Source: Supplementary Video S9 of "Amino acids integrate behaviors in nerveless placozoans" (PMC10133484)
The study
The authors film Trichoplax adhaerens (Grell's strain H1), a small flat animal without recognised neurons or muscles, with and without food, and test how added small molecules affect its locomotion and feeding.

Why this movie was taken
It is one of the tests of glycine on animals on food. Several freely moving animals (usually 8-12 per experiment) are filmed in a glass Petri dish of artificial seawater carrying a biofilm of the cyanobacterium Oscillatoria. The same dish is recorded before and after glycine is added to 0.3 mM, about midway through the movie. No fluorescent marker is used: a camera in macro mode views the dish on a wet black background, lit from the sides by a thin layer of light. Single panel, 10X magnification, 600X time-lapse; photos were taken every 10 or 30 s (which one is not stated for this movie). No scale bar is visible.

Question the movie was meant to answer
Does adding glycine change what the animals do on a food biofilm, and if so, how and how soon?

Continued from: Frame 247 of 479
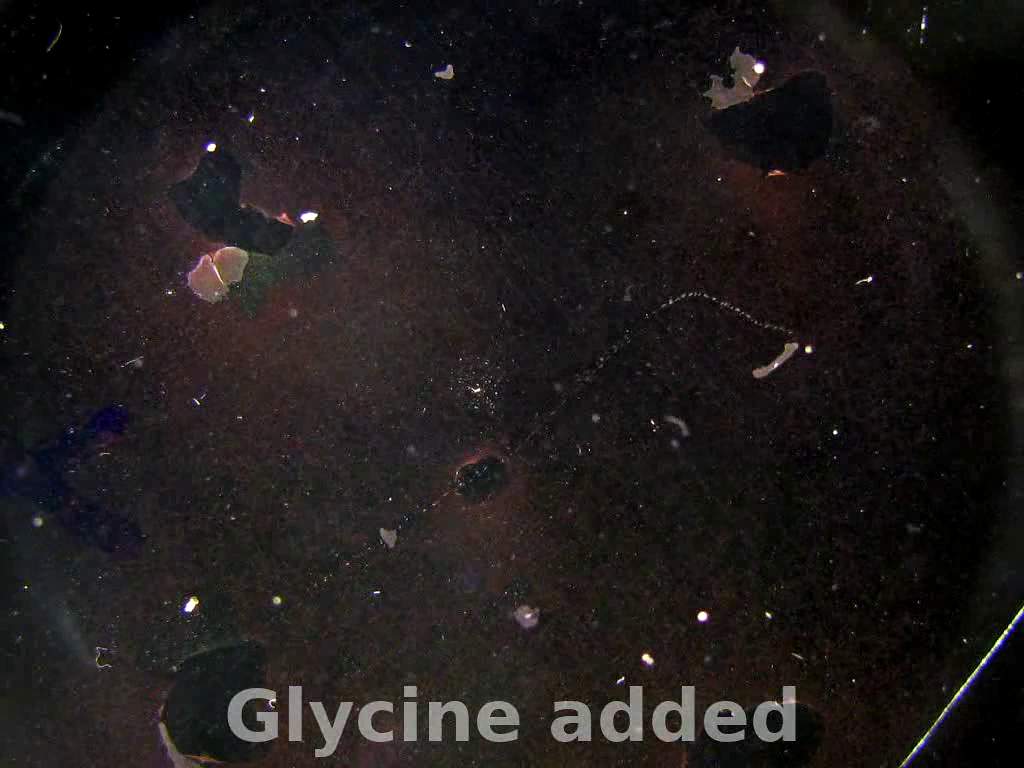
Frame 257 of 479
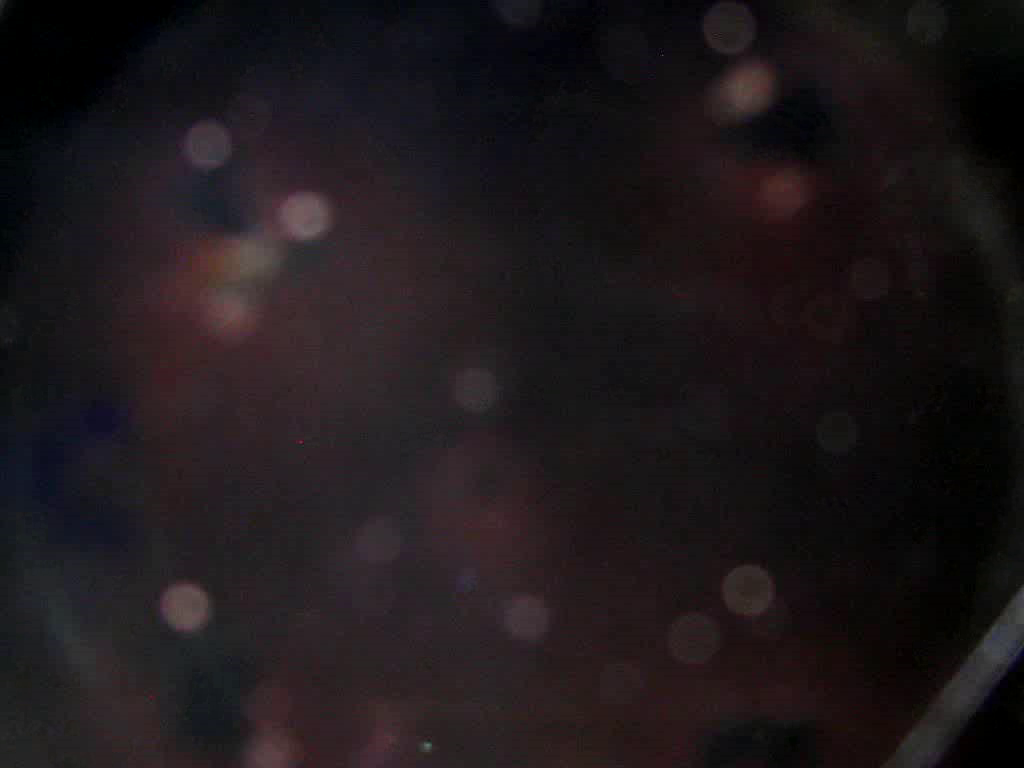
The original feeding pair now contracts and separates, breaking off its feeding about 10-16 photo intervals after glycine was mixed in. At baseline the pair spread and drew in about every 25 intervals; this contraction begins just after the spread peak and bottoms out only 17-18 intervals after the last drawn-in phase, with the outline about a third smaller than in any drawn-in phase since they became a large pair. It is therefore early and unusually deep, probably a forced end to the bout rather than the ordinary cycle. One body curls with a bright rim, the seam opens, and by the end both are apart and already re-expanding. Strong tint lies in the place they vacate and spreads past their former edge, so at least part of the feeders' pigment lay beneath them, probably released from *Oscillatoria* by lipophil secretion and let out when the lower epithelium lost its hold.

Two neighbours that folded earlier stay compact, while the one near the lower-left gap loosens slightly, so their contraction outlasts a brief twitch. The far-gap animals draw in their ragged margins. The response remains partial: the central glider travels more than two body lengths, so its cilia still propel it, and the small disc hardly changes. In the last frame defocus enlarges every bright spot, so posture cannot be judged.

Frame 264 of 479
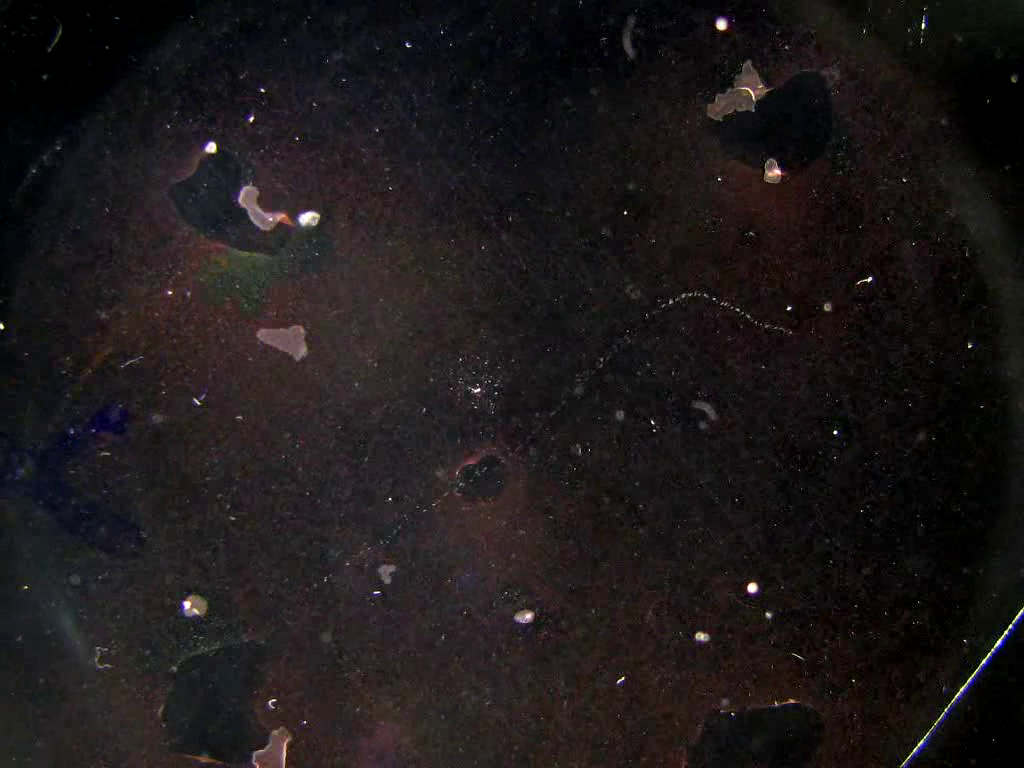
Both members of the original feeding pair have resumed gliding, about 20-26 photo intervals after glycine was mixed in, so their contraction was short and did not disable the cilia. One stretches into a strip and crosses onto the bare gap, off its food; the other broadens into a wedge and moves away from the vacated patch. Glycine may have ended their bout, but baseline bouts also ended this way.

The opposite change happens at the far gap: the central glider, which had travelled through the addition, reaches the gap's lower edge, draws up there over a bright fleck of film and stops. A glider exposed to glycine can therefore still settle at food, though lysis is not yet shown. Beside the lower-left gap another animal folds at the edge with pigment next to it.

The pigment uncovered by the pair streams away as a plume that swings direction and fades, while a differently coloured patch stays fixed. Soluble phycobiliproteins are probably washing out of lysed *Oscillatoria*, leaving chlorophyll-rich residue; much of the strong tint was loose lysate, probably held beneath the bodies.

Recovery is uneven. Two folded neighbours remain compact, and the small central animal keeps reshaping.

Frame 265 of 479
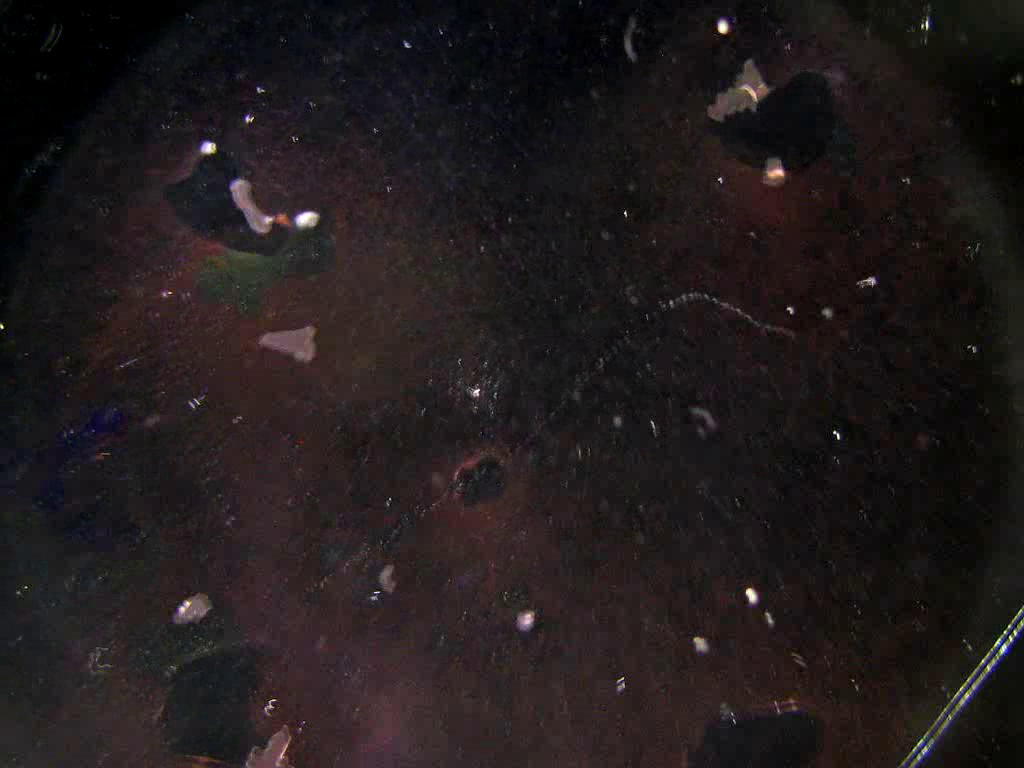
The animals mostly continue as they were, about one photo interval on, with reshaping but no new shared contraction. Near the lower-left gap, the round, tinted body with bright folds becomes a paler oval with an uneven margin, so it is probably relaxing partway as its epithelia unfold. The former feeder on the bare gap straightens from a curled strip into a rod, and the small central animal goes from three-lobed to crescent-shaped. The far-gap pair keeps its contact while one margin becomes more scalloped. Several other bodies remain compact, so recovery after glycine is still uneven.

The escaped pigment thins further, especially along one arm of its plume, probably by dilution, while the altered feeding patch stays put. That supports soluble lysate over fixed residue. Fixed scratches and fibres are doubled, so small displacements and the wedge-shaped animal's slight advance cannot be read as gliding.

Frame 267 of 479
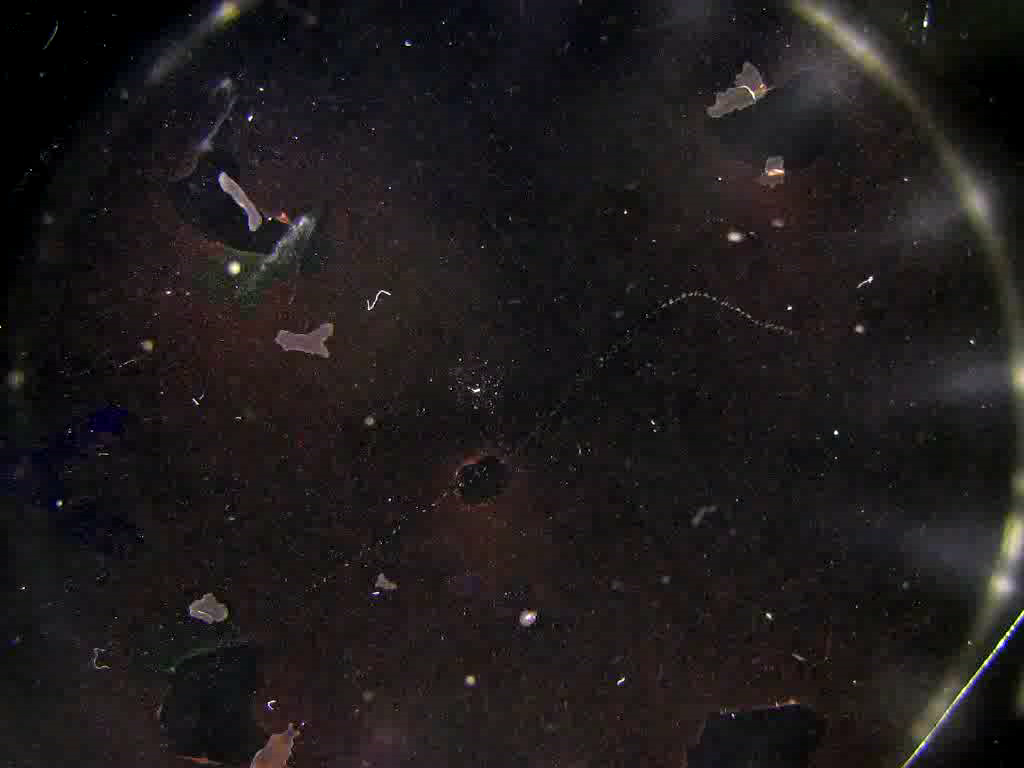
Two folded animals disappear from the film while spread ones stay attached. Within the last photo interval the two compact bodies flanking the original feeding gap are gone, and at each site a pale wisp now trails away from the same spot. A newly lit dish rim shows that the water or dish was disturbed again, so these losses are neither gliding nor unfolding. The bodies may have been pulled off whole, dragging slime or film with them, or torn; a bead that appears nearby could be one of them but cannot be matched. Balling up probably lifts most of the lower ciliated epithelium from the film, leaving too little adhesion to resist flow, yet one compact body near the small central animal does hold. Two bright round spots on open film also vanish, but they were never seen as spread animals and are probably particles.

The flat animals keep reshaping. The one near the lower-left gap continues to unfold into a pale, lobed sheet, so its contraction was reversible. The wedge becomes forked and advances slightly, the animal newly settled at the far gap's lower edge spreads onto bare glass, and the pair there keeps its seam. This new disturbance confounds any later response with glycine.

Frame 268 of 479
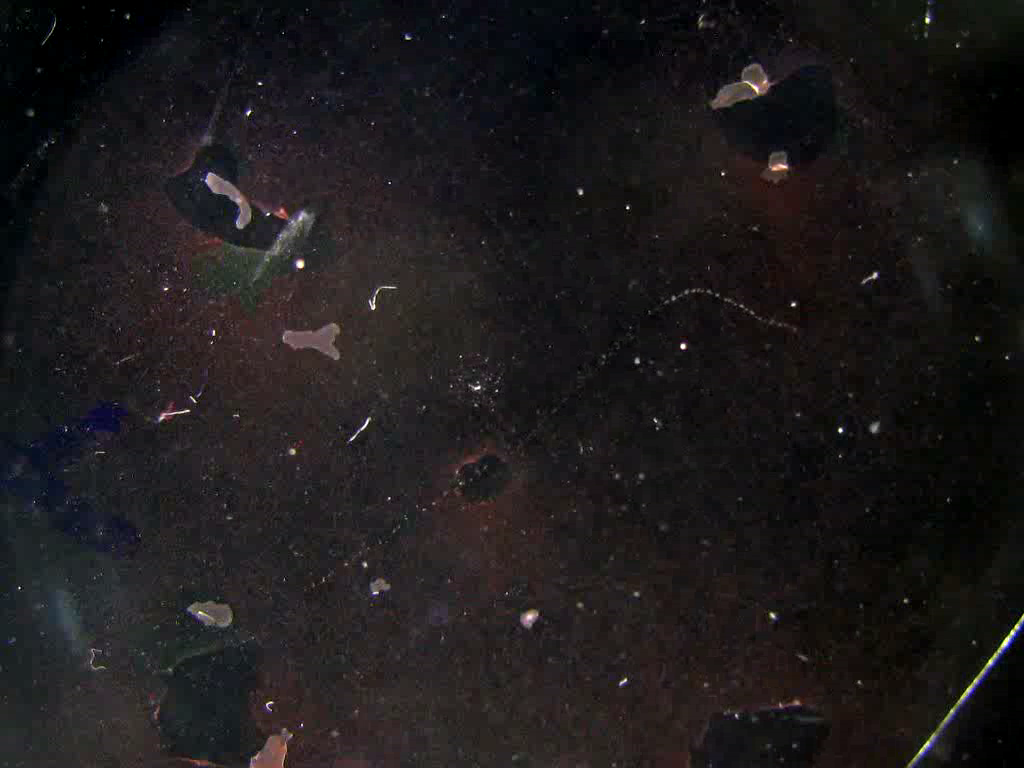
The flat animals keep their hold through a second photo interval of disturbed water, probably through cilia and adhesion along the lower epithelium, while loose material is rearranged around them. Round, defocused spots change places or vanish and new fibres appear. The two lost compact bodies have not returned to their places; the wisp beside the original feeding patch stays where one of them lay, which fits slime, film or torn tissue better than drifting debris. One compact body near the small central animal still holds its place, so folding does not always end in detachment.

The attached animals mainly reshape. Near the lower-left gap, the animal draws its lobes into a smoother oval with a bright fold. The former feeder on bare glass bends from a rod into an arch, the small central animal rounds up, and the far-gap pair smooths its ragged margins without losing its seam. Contractile cells probably drive these local changes; with the water disturbed, none can be credited to glycine.

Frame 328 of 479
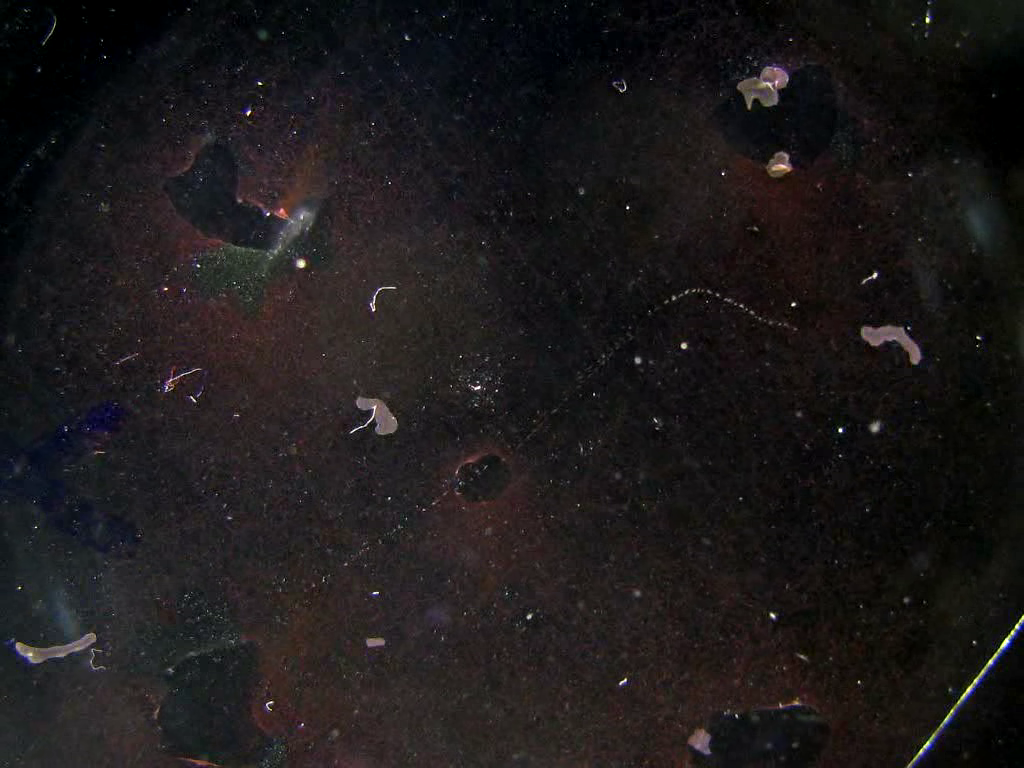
The animals regain gliding, and some feed again, so 0.3 mM glycine does not disable cilia or abolish lipophil secretion. The water is calm, making this travel ciliary. One former feeder crosses the dish over many body lengths; the other leaves bare glass for the film, then reshapes beside a fibre. The compact body that held on unfolds and glides to another gap's edge, where it rounds up and tints slightly, perhaps starting a bout.

At the lower-left gap, one animal colours strongly from about 30 to 55 frames after mixing, spreading and drawing in over the same spot. It then moves off and leaves a pigment plume that fades, probably lysate diluting once uncovered. The animal that settled at the far gap's lower edge also colours and pales, while the pair there stays joined. Lysis therefore begins and runs in glycine. After this bout ends near frame 300, however, no animal is strongly tinted for the rest of the interval, whereas baseline nearly always had one.

The small central animal still contracts to a bright knot and partly reopens, as animals did at baseline. The two vanished compact bodies have not visibly returned to their places.

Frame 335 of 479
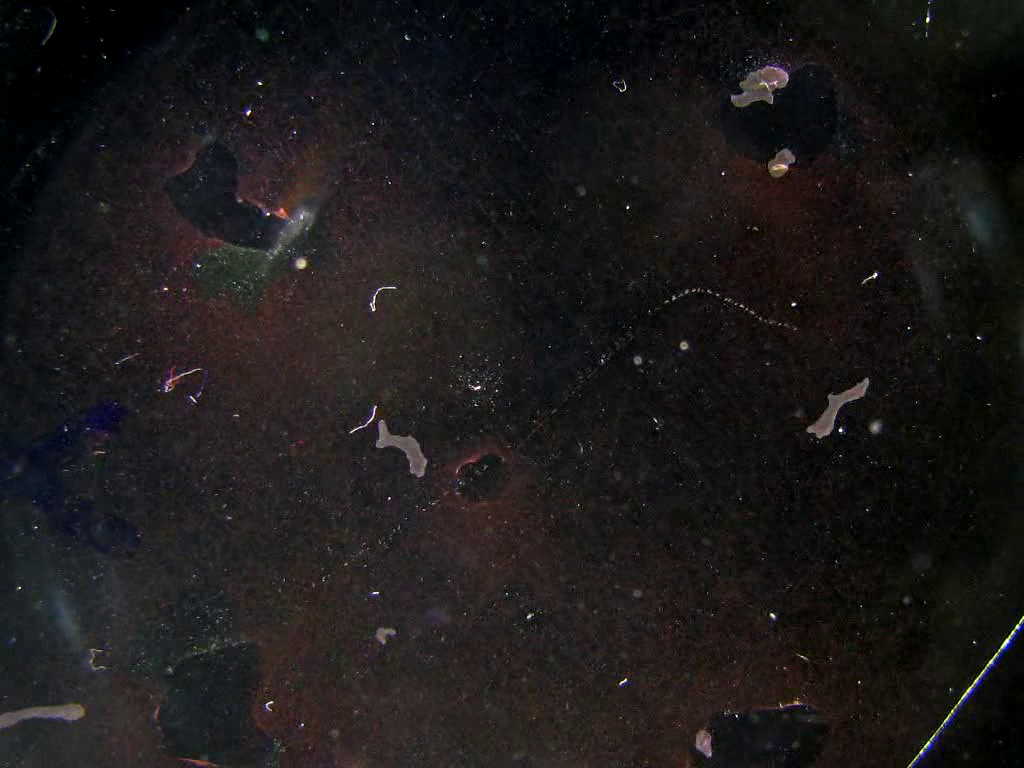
About 90 to 97 frames after glycine was mixed in, three animals are gliding in calm water while others stay put. Gliding and holding are again mixed as at baseline, but no animal on the film is strongly tinted. The far-right glider travels over a body length as it passes from arch to S-curve to waisted strip. Its broad end leads into the turn and the tail follows, probably because cilia pull the two ends unequally and contractile cells reshape the sheet between them. The strip near the dish margin slides broadside at first, then nearly halts, so its travel is not tied to its long axis, as expected without a fixed front.

The animal bent against the fibre extends toward the small central gap, its trailing end narrowing beside the fibre before coming clear; it may have been briefly snagged.

The animal at the far gap's lower edge stays drawn up over a bright fleck of film but pushes a pale lobe onto bare glass, so one region can spread while another holds. The neighbouring pair remains in contact, and the small central animal reshapes in place.

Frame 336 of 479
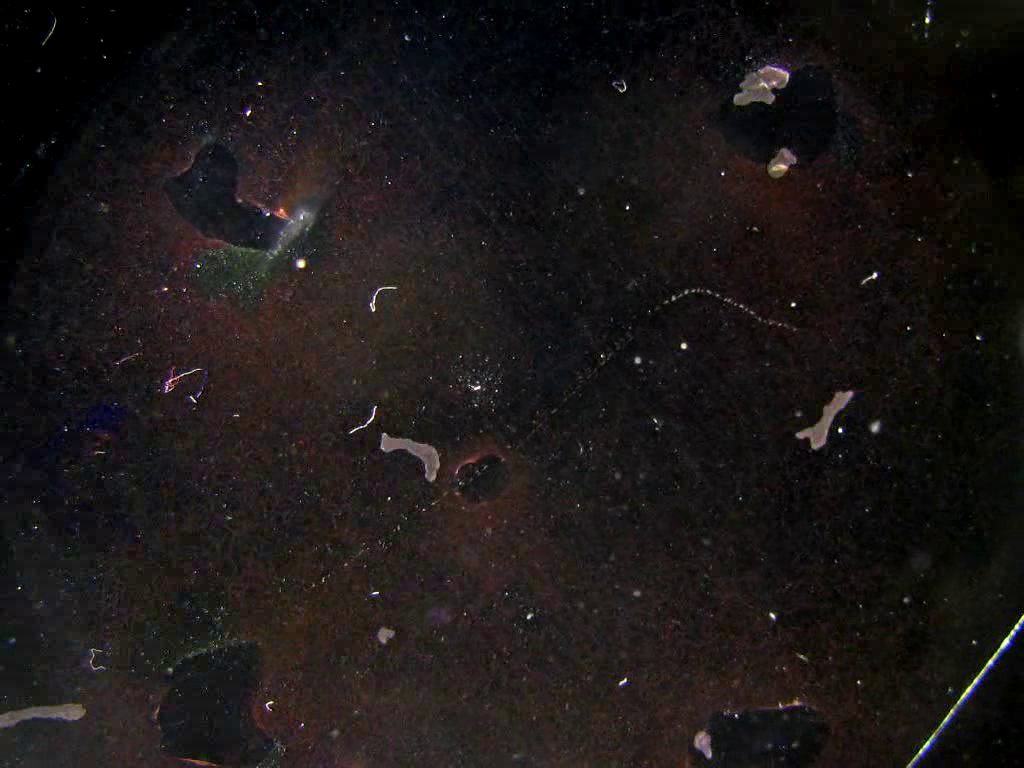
The animals continue ordinary gliding and reshaping one photo interval on, with no shared contraction. The far-right glider advances by a fraction of its body length, still led by its lower end, which splits from a blunt tip into two short lobes. Probably cilia on either side of the leading edge pull in slightly different directions while contractile cells let the sheet between them draw in. The animal that may have been snagged moves clear of the fibre toward the small central gap and bends into a smoother arch, so any hold was brief.

The small central animal fills out from a notched crescent into a rounder body, and the one beside the lower-right gap also becomes more compact; neither travels far. The far-gap animals and the margin strip hardly change.

Much of the tinted patch near the left margin disappears, but haze and film texture change across the dish at the same moment, probably a compression refresh, so this cannot be read as sudden pigment loss.

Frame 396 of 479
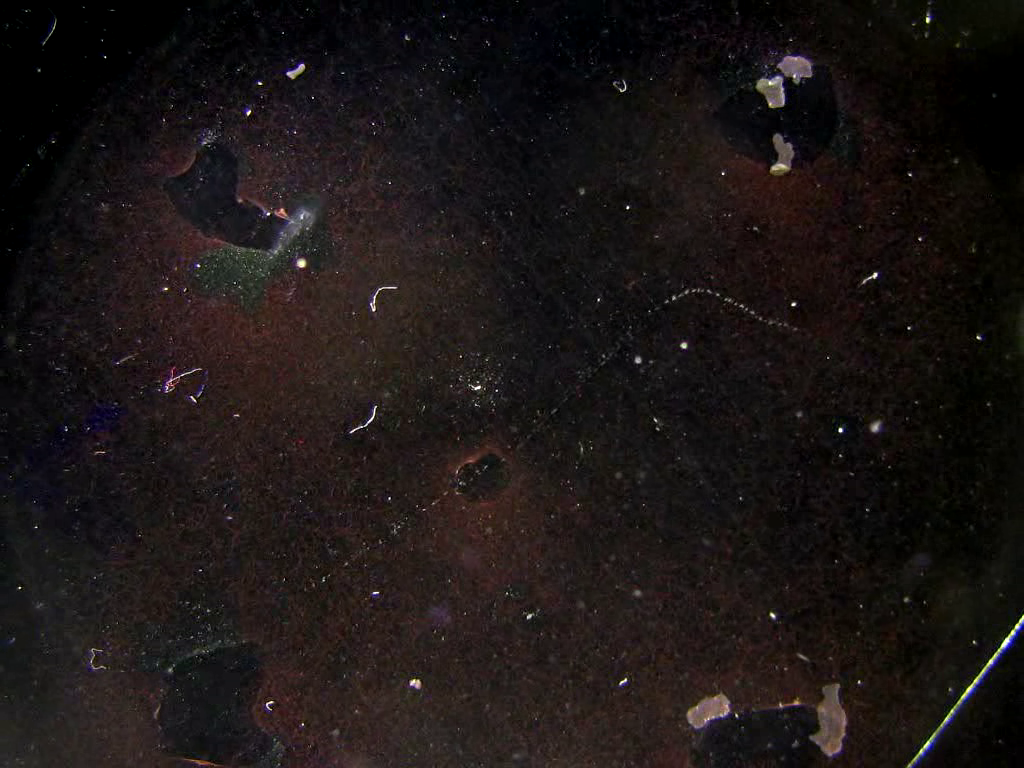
Two gliders give up travelling and settle at the lower-right gap, so about 100-158 frames after glycine was mixed in, animals still go from gliding to holding at a film edge. The far-right glider reaches the gap's right side within 20 frames and spreads there. The once-bent animal rounds the small central gap as a thin arc, crosses the film and draws up compactly at the left corner by 40 frames. Their ciliary transport probably slows there while contractile cells shorten or broaden the sheet. As the second arrives, the small resident stretches into a strip and glides out of view, so holding at an edge can end within a few frames. Neither arrival colours strongly, so lysis is not shown. Loose food at the edge or cues from the resident could draw them.

The far-gap pair mostly separates late, one member showing a bright fold, while their neighbour stretches across bare glass with one end still on the bright fleck at the edge. The small central animal contracts to a bright knot, partly reopens and tightens again. The margin strip leaves view and a newcomer enters from the dish's upper side. These staggered changes resemble baseline movement rather than a shared glycine response, though strongly tinted feeding is still missing.

